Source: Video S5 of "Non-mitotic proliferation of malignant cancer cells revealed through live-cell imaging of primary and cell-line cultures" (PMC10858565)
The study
The authors culture cells from surgically removed human brain tumours, and two cancer cell lines, film them live, and record how the cells behave and proliferate, including after anti-cancer drugs in the cell lines.

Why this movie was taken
It is part of a survey of primary cultures from different patients' tumours. Three clips play one after another, labelled A, B and C. A (0–16 s of the video) is Case 3, an atypical meningioma of the parietal lobe; B (17–45 s) is Case 11, a recurrent meningioma; C (45–56 s) is Case 70, a brain metastasis of breast cancer. The images are greyscale transmitted light with no fluorescent marker mentioned; the methods describe time-lapse phase contrast at 10X, generally one image every 5 min for up to 5 days, but the interval and length of each clip are not stated. No drug treatment is stated for these clips. A white arrow in the first frame points to one cell. Scale bars 20 µm.

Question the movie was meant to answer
How do individual tumour cells from these patients behave over time, do they divide, and if so what is produced and what becomes of it?

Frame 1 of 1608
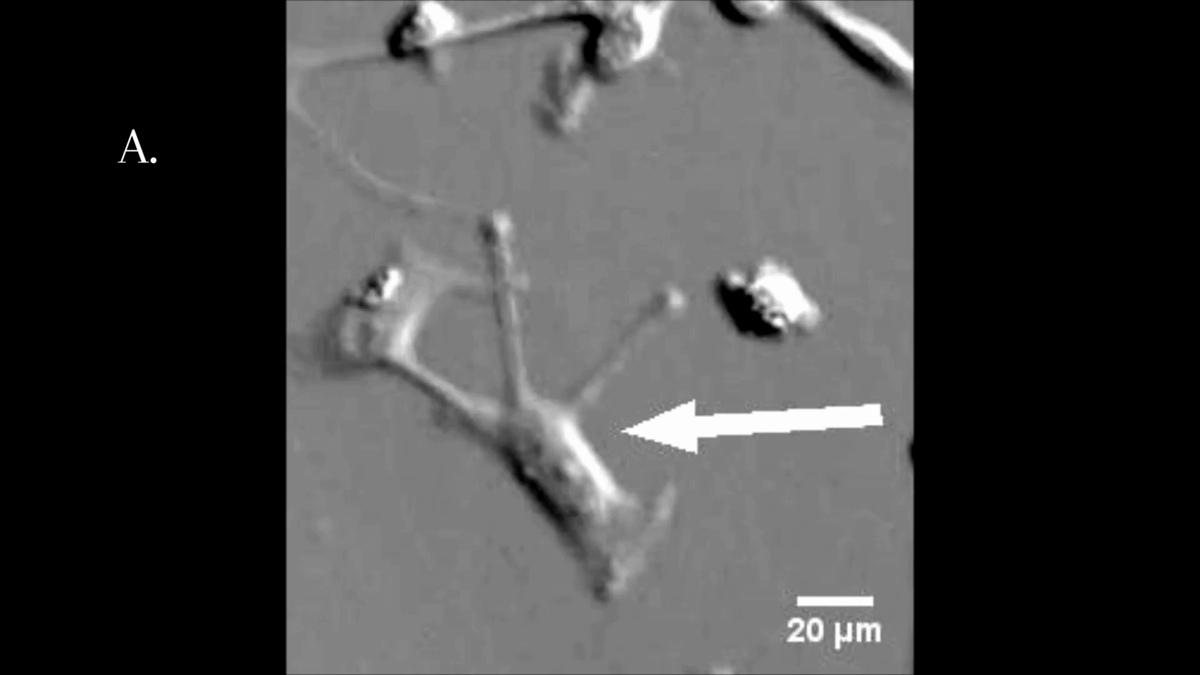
The arrowed cell, from an atypical meningioma, is attached, spread and apparently in interphase: its body is elongated and about 45 µm long, with none of the rounding that usually precedes mitosis. Meningiomas arise from arachnoid cap cells of the brain's coverings, although a primary culture can also carry stromal cells, and no marker here confirms this cell's identity.

The cell extends two thin, straight processes, each roughly 40–50 µm long and ending in a small knob, probably an adhesive or exploratory tip built on actin and microtubules. A third, thicker process reaches a flatter neighbour; contact is visible, but whether the two cells are merely touching or still joined after an earlier division cannot be told from one frame. The opposite end fans out against the dish, probably as a lamella. Sparse neighbours leave it open space. A compact, highly refractile body nearby is rounded up or dead, or is debris.

Normally such a cell would replicate its DNA, retract and round up, segregate its chromosomes on a bipolar spindle, and split into two daughters that respread. Tumour cells can depart from this through failed cytokinesis, multipolar or unequal division, or daughter death. Following this individual tests whether it divides, how many cells result, and whether they survive. Its nuclear number and ploidy are not resolved here.

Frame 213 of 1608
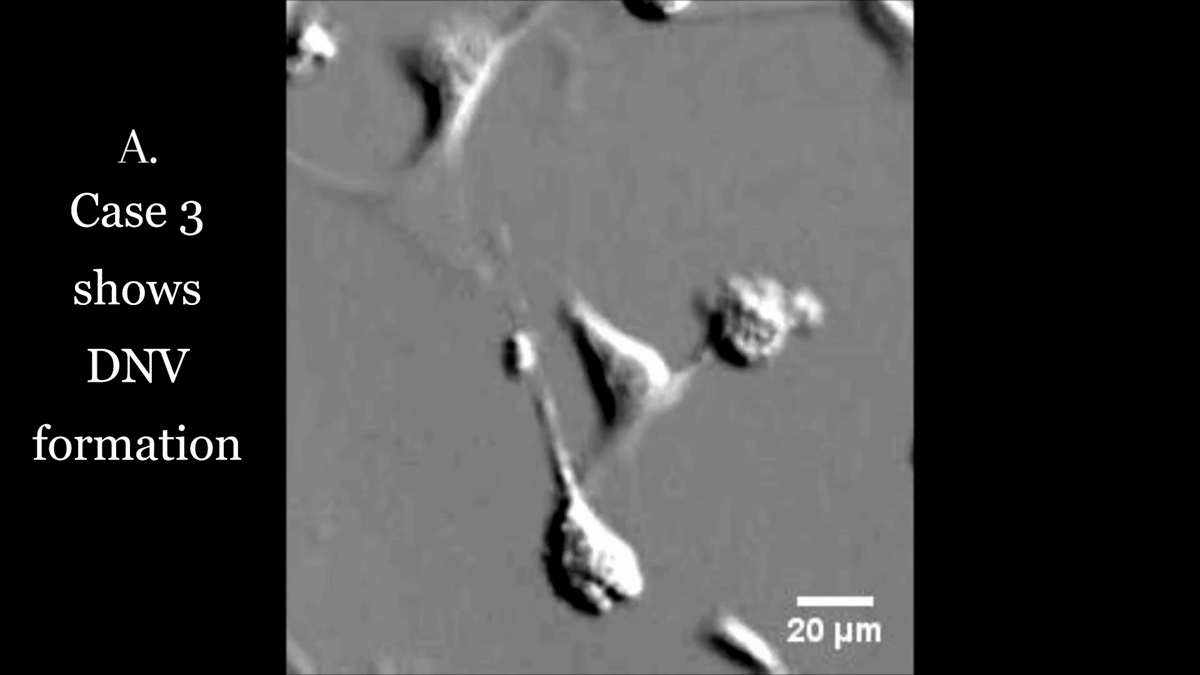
The arrowed cell has contracted abruptly without dividing. For most of the interval it stayed spread, losing one knobbed process but keeping the other two. Only near the end did it pull in its lamella and side process, leaving a lumpy, refractile teardrop tethered by one thin strand. That implies rapid actomyosin contraction with loss of adhesion. Mitotic rounding remains possible, but the coarse surface fits blebbing, vesicle formation or early death better. The caption announces "DNV formation" without defining it, and I cannot yet identify a vesicle being formed.

The neighbour let go early, so its link to the arrowed cell was separable, though that does not exclude sister cells. It migrated across the arrowed cell's long process, carrying a refractile clump that later separated from it. The bead now on the strand is probably that clump rather than something the arrowed cell shed. The neighbour now reaches the rounded body nearby, which has become more granular; exploratory contact or attempted uptake could explain this.

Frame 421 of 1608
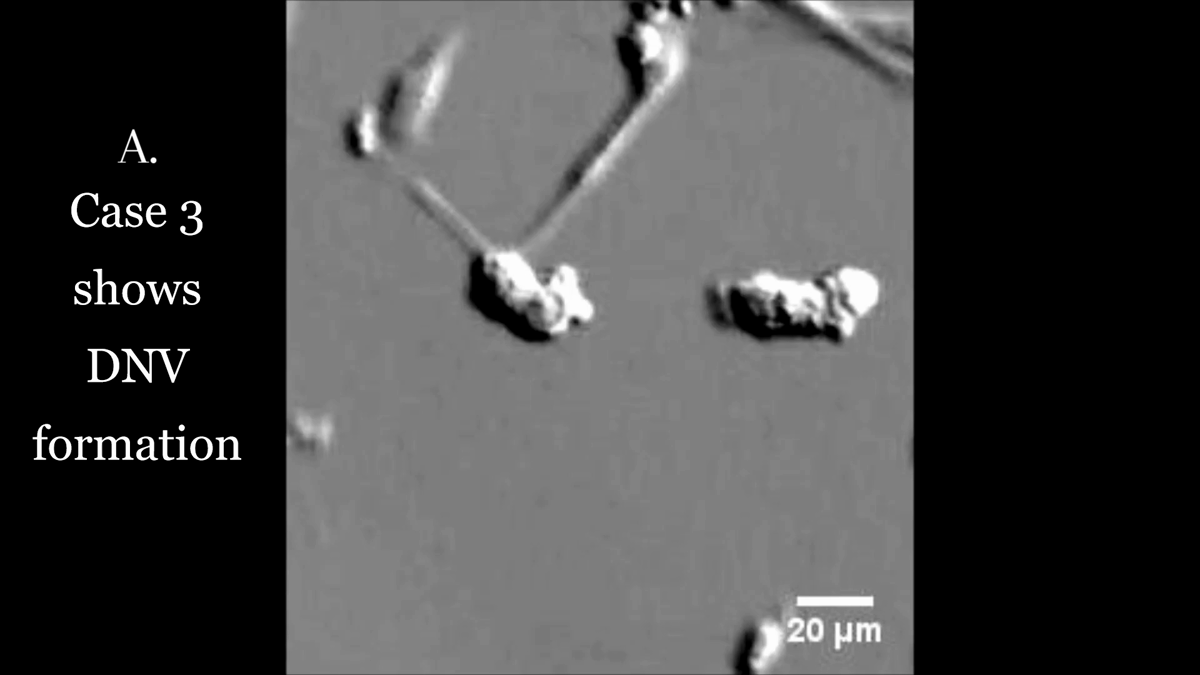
The arrowed cell's fate becomes uncertain just as a probable division plays out beside it. In one step between images, the lumpy teardrop and its neighbour give way to a blebbing ball about 7 µm from the teardrop's place and a smooth sphere, about 25 µm across, on the strand some 50 µm away. Position and texture make the ball the likelier arrowed cell and the sphere the likelier neighbour, but a cell reeled in along its strand would swap them. The ball then smooths, shifts to the granular body and joins it in one mass that keeps changing its lobes; clumping, fusion or engulfment cannot be separated here.

The sphere stays smooth at the tip of the flat upper cell, as expected of cortical actomyosin tension during a mitotic hold. Late in the interval it elongates with a bulge at one end, then separates into two bodies of comparable size, which next lie end to end across a narrow waist. Cytokinesis is the best reading, though multipolar division or apoptotic blebbing remains possible. The two bodies then draw back into one knobbly mass, so furrow regression is not excluded. The upper cell stays spread. Without a nuclear marker, I cannot say which lobes hold nuclei.

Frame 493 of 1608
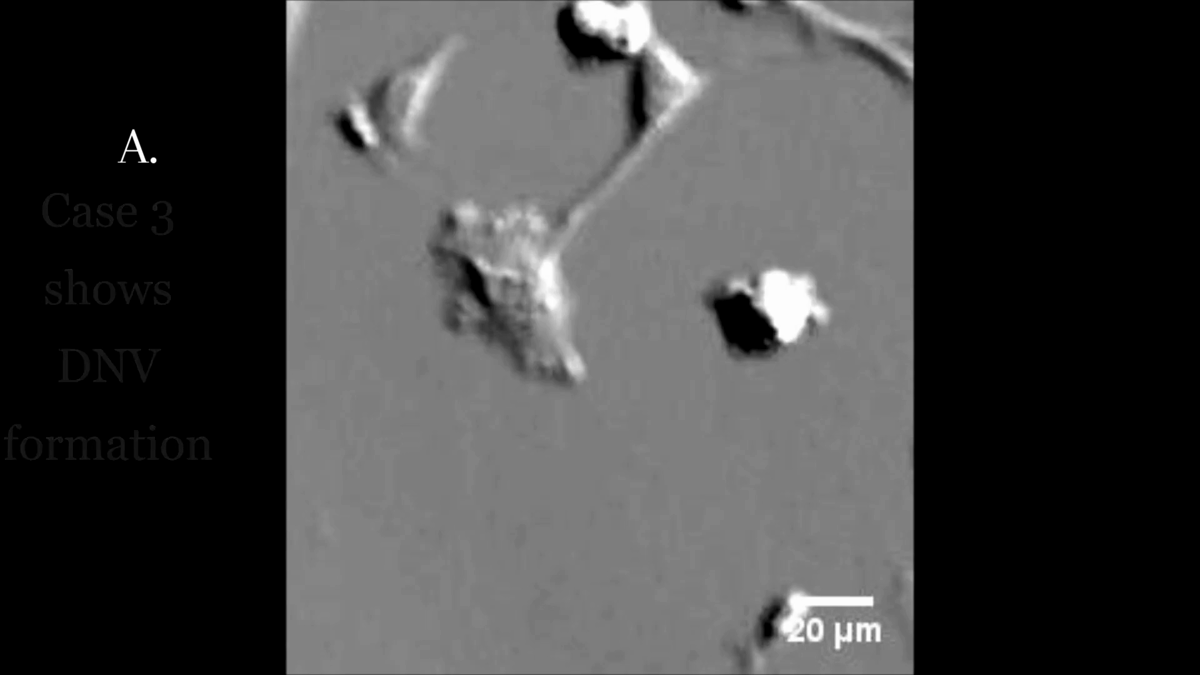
The mass at the upper cell's process, briefly two bodies before, reattaches and respreads, so active adhesion, with actin-driven protrusion, probably replaces cortical contraction. Lobes first push out around its edge, then it flattens into a ragged, granular sheet almost 50 µm long with a tapering end. Splitting followed by spreading fits exit from mitosis better than apoptosis, although non-mitotic blebbing with recovery, or granular flattening after lysis, is not excluded. Partway through, two lobes meet along a ridge, so this could be two overlapping daughters or one cell after failed cytokinesis; nuclei are unresolved.

The long strand fades as the mass spreads, probably by detachment or retraction. The upper cell stays attached and in contact.

The other mass nearly pinches into two clusters, then gathers into one compact, ragged clump. It produces no spread daughters, so injury or death fits it better. The clip ends while the sheet is still changing, so neither its final shape nor its cell number is settled.

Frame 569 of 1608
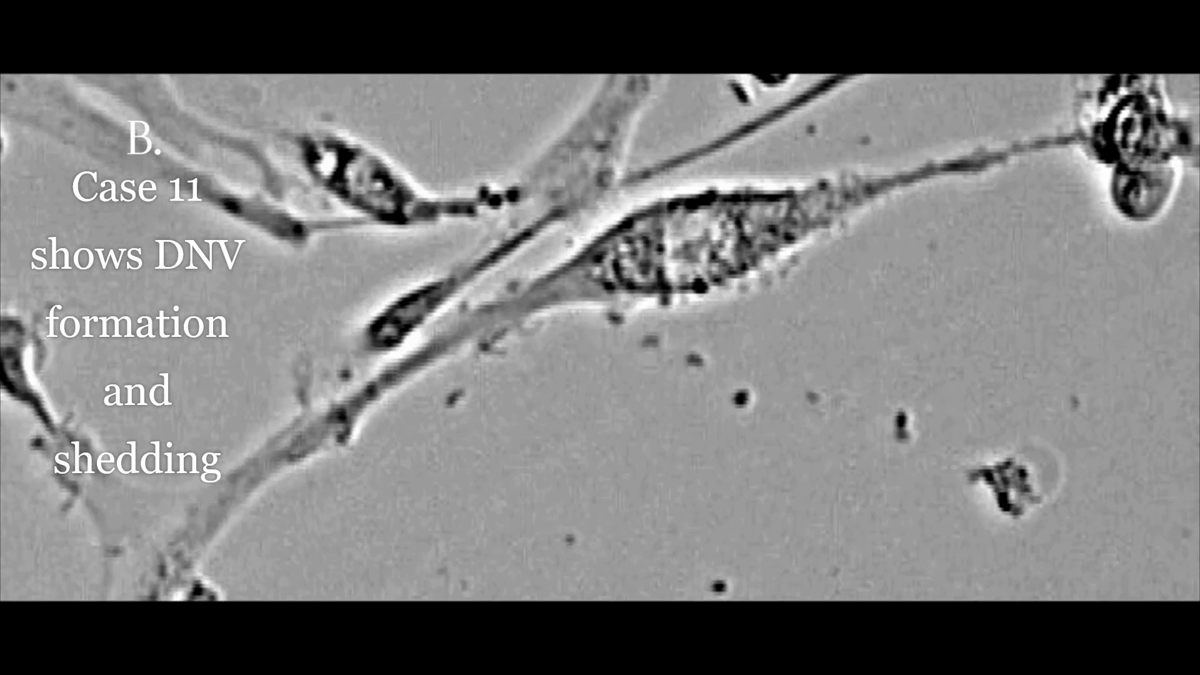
This is a different patient's culture, a recurrent meningioma, so it cannot show what became of the Case 3 mass. The large spindle cell stays spread and shows no mitotic rounding. Its two long processes, probably held out by microtubules and adhesions, keep it in tension between a refractile cluster and a broader attachment. The process toward the cluster lengthens and thins while small knobs along both processes shift, suggesting membrane ruffling or transported cargo. The pale oval in its body, probably the nucleus, becomes harder to distinguish among coarse granules; this could be nuclear reshaping or merely overlying cytoplasm.

A small, dark, compact cell migrates steadily alongside the far end of the long process, its rounded body stretching out and leaving a thin, barbed tail that probably consists of retraction fibres.

The caption announces DNV formation and shedding, leaving both terms undefined. The particles beside the spindle cell were already there when the clip began and barely move, and I see nothing released yet.

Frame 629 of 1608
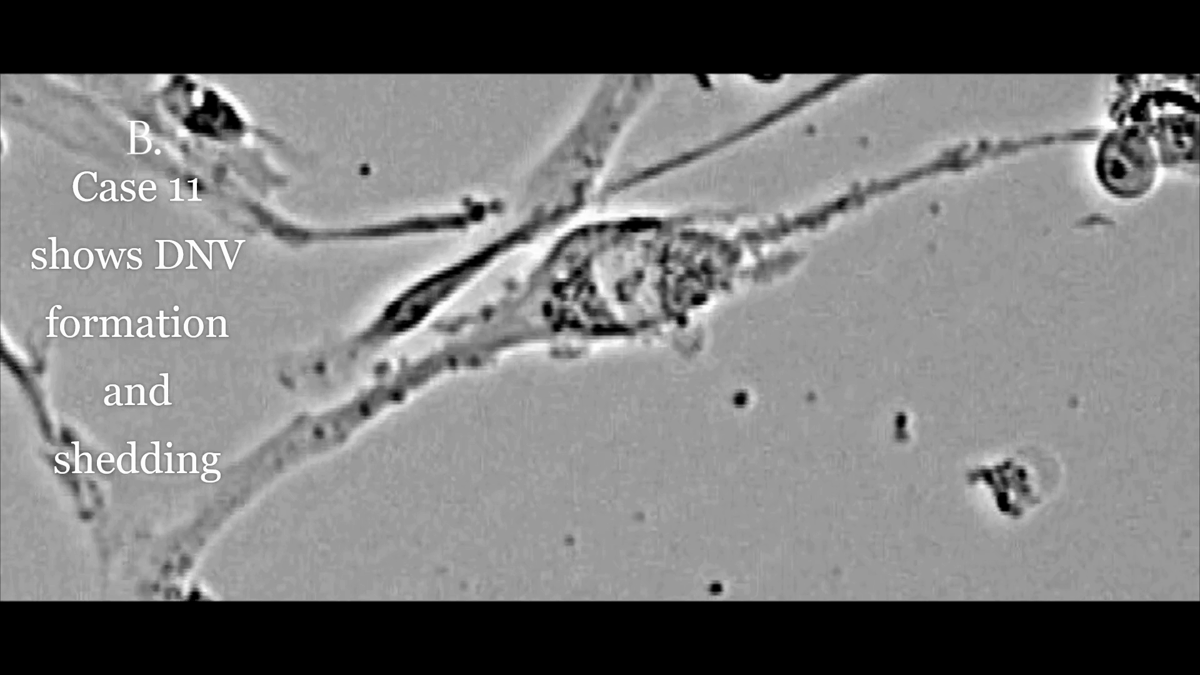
The spindle cell is contracting and shifting its body along its own axis, away from the refractile cluster, without dividing. The body shortens and thickens while the pale oval, probably the nucleus, travels with it; the process toward the cluster stays attached, lengthens and becomes beaded. That fits actomyosin pulling body and nucleus toward the broader attachment. The oval is clear again, with dark spots that could be nucleoli, so overlying granules better explain its earlier blurring. A visible nucleus and retained processes argue against mitotic rounding, though this could be an early approach to it.

Early on, the cell pushes a short, probably actin-based protrusion from its free side toward the nearest particles, which then can no longer be seen on the dish. Capture or sweeping along the membrane is likelier than shedding; uptake is unproven. The protrusion later shrinks to a blunt, bleb-like knob, still attached.

Nearby, the small dark cell beside the long process spreads a pale lamella at its free end, while a refractile cell leaves its neighbour's process behind. No DNV release is visible.

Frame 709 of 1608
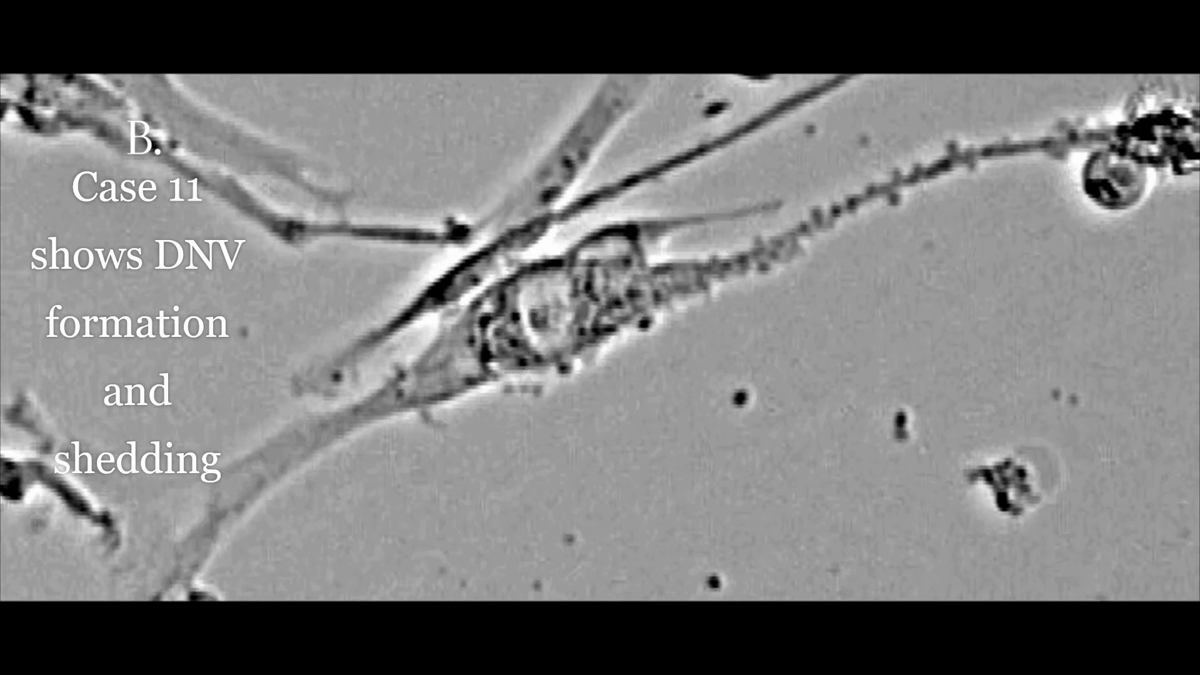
The spindle cell is still translocating rather than dividing. Its nucleus, pale with dark spots, moves with the granular body further toward the broad attachment. The persistent nucleus and anchored processes weaken my suggestion of an early approach to mitosis. Actomyosin contraction probably drives the shift, while the trailing process stays attached to the refractile cluster and becomes studded with short spikes, probably filopodia or retraction fibres, though membrane beading under stress could look similar.

The body's rear flank, beside its neighbours, sends out a thin process that extends, shortens and extends again. By the end, a pale, box-like compartment bounded by dark edges bulges at its base. This could be a lamella, a vacuole, a budding lobe or part of another cell lying against it, but it remains in contact.

On the free side, a granular ruffle or bleb swells, then shrinks to a faint row of granules at the cell edge. Some material may be shed here, but thin attached membrane is equally possible. The small dark neighbour meanwhile thins, and its body drifts toward its long process, away from the lamella it spread earlier.

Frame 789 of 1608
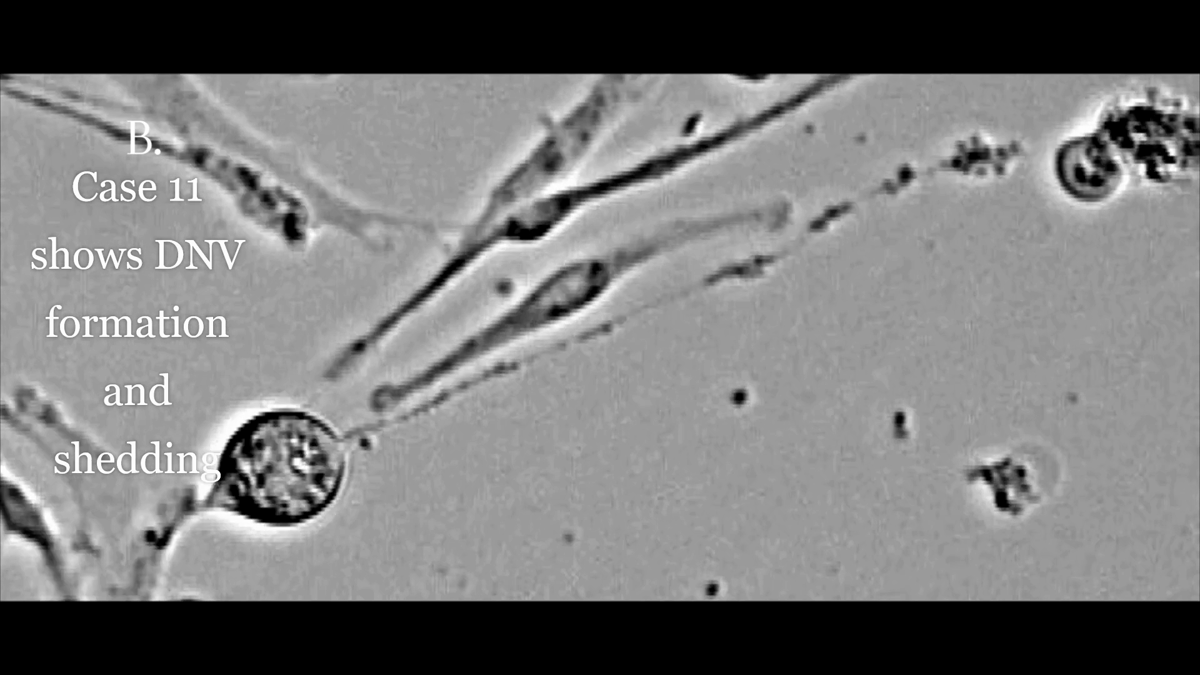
The large spindle cell is now probably entering mitosis, reversing my previous judgement that its translocation argued against this. The nucleus still shows a dark, nucleolus-like spot early on. The body then swells into a lens as the nuclear outline and spot fade, fitting chromosome condensation and nuclear envelope breakdown, though granules could hide them. Adhesion loss and cortical actomyosin then draw the cell into a smooth sphere near its broad attachment. Its long process thins into a beaded strand, probably a retraction fibre, that breaks up near the refractile cluster. Detachment under stress remains possible; no chromosomes or furrow are resolved.

The flank "compartment" separates as the body withdraws, becoming a slender, two-ended spindle with an oval, nucleus-like centre. A smaller cell that had been lying against or under the large one is likeliest, but budding cannot be excluded, so this is the main candidate for what the caption calls shedding. The earlier edge granules disappear without visible release.

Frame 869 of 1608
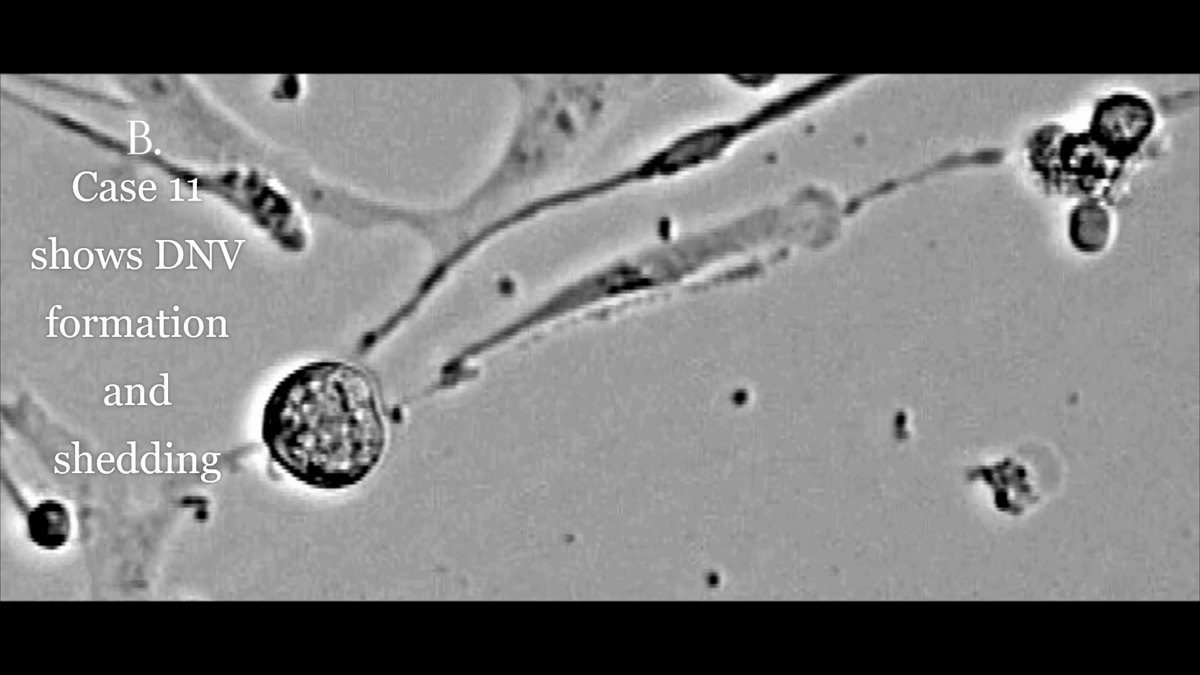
The large cell is still rounded, which fits a mitotic hold before anaphase, when the spindle checkpoint can delay separation until chromosomes attach. It stays a smooth sphere with no furrow while its tether to the broad attachment withers; late on, it shifts toward the slender cell and a shallow pale bulge appears on that side. Cortical tension probably maintains the shape, but no chromosomes are resolved and arrest or injury remains possible.

The authors' arrow briefly marks the slender, two-ended body early in the interval, presumably as the shed product. It behaves like a living cell: its far end fans out, probably as a lamella, and advances along the old strand's track. A beaded thread then joins that end to the refractile cluster, either a new process or adopted strand remnant. Its separation was visible, but its origin was not, so a previously overlapping cell still fits.

The old strand fragments into a line of beads beside the slender cell, and a clump of its residue, first next to the sphere, reaches that cell's near end. The small dark cell's body moves away along its lengthening process, while another cell near the broad attachment rounds up on a thin tail.

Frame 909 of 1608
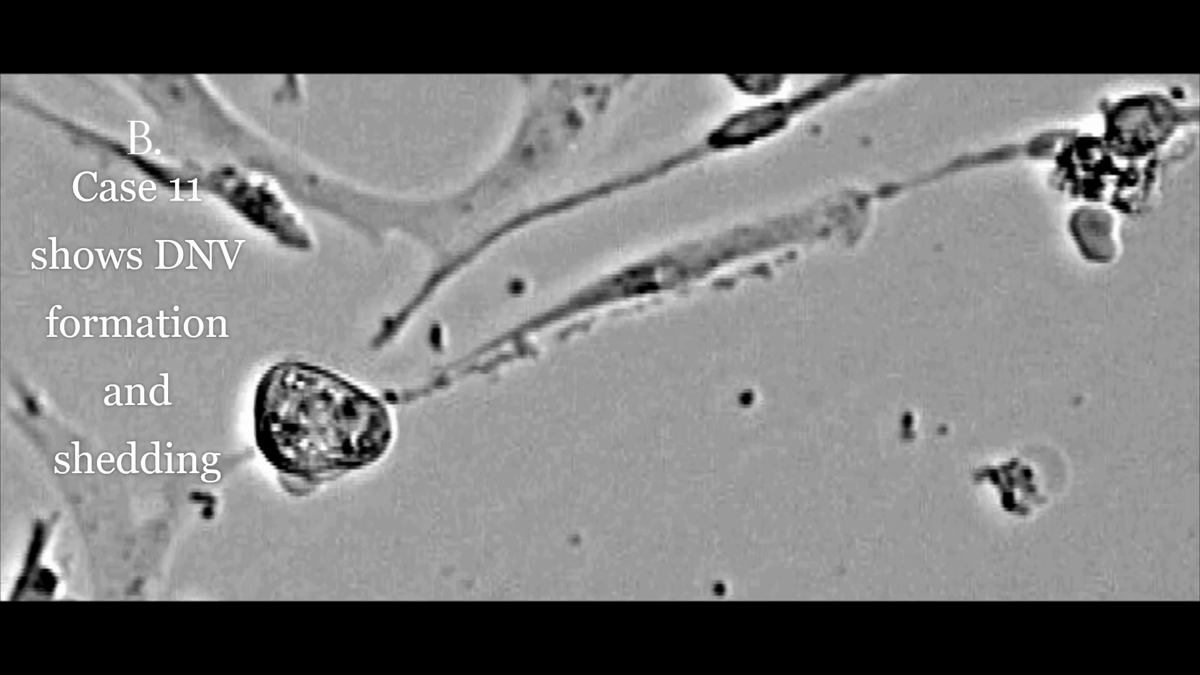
The large cell has lost its mitotic sphere without dividing. The pale bulge facing the slender cell widened into an almost granule-free crescent, then granular cytoplasm drew closer to the edge as the cell became D-shaped and then a blunt triangle. That sequence fits a broad bleb: membrane lifts off a weakened actomyosin cortex, clear cytosol enters and organelles follow. A second, smaller bleb enlarges on the opposite flank but stays attached. Early anaphase or mitotic exit could produce such instability, but with no furrow or resolved chromosomes, prolonged arrest or injury remains possible.

The slender cell's near end runs along the large cell's old beaded strand, whose last bead sits at the triangle's point, so remaining tether probably links the two and tension may help shape that point. The slender cell keeps its dark centre. Its free flank looks ragged because the strand's beads lie against it and the clump of residue slides from its near end along its side, so this roughness is probably the large cell's leftover tether rather than new protrusion or shedding.

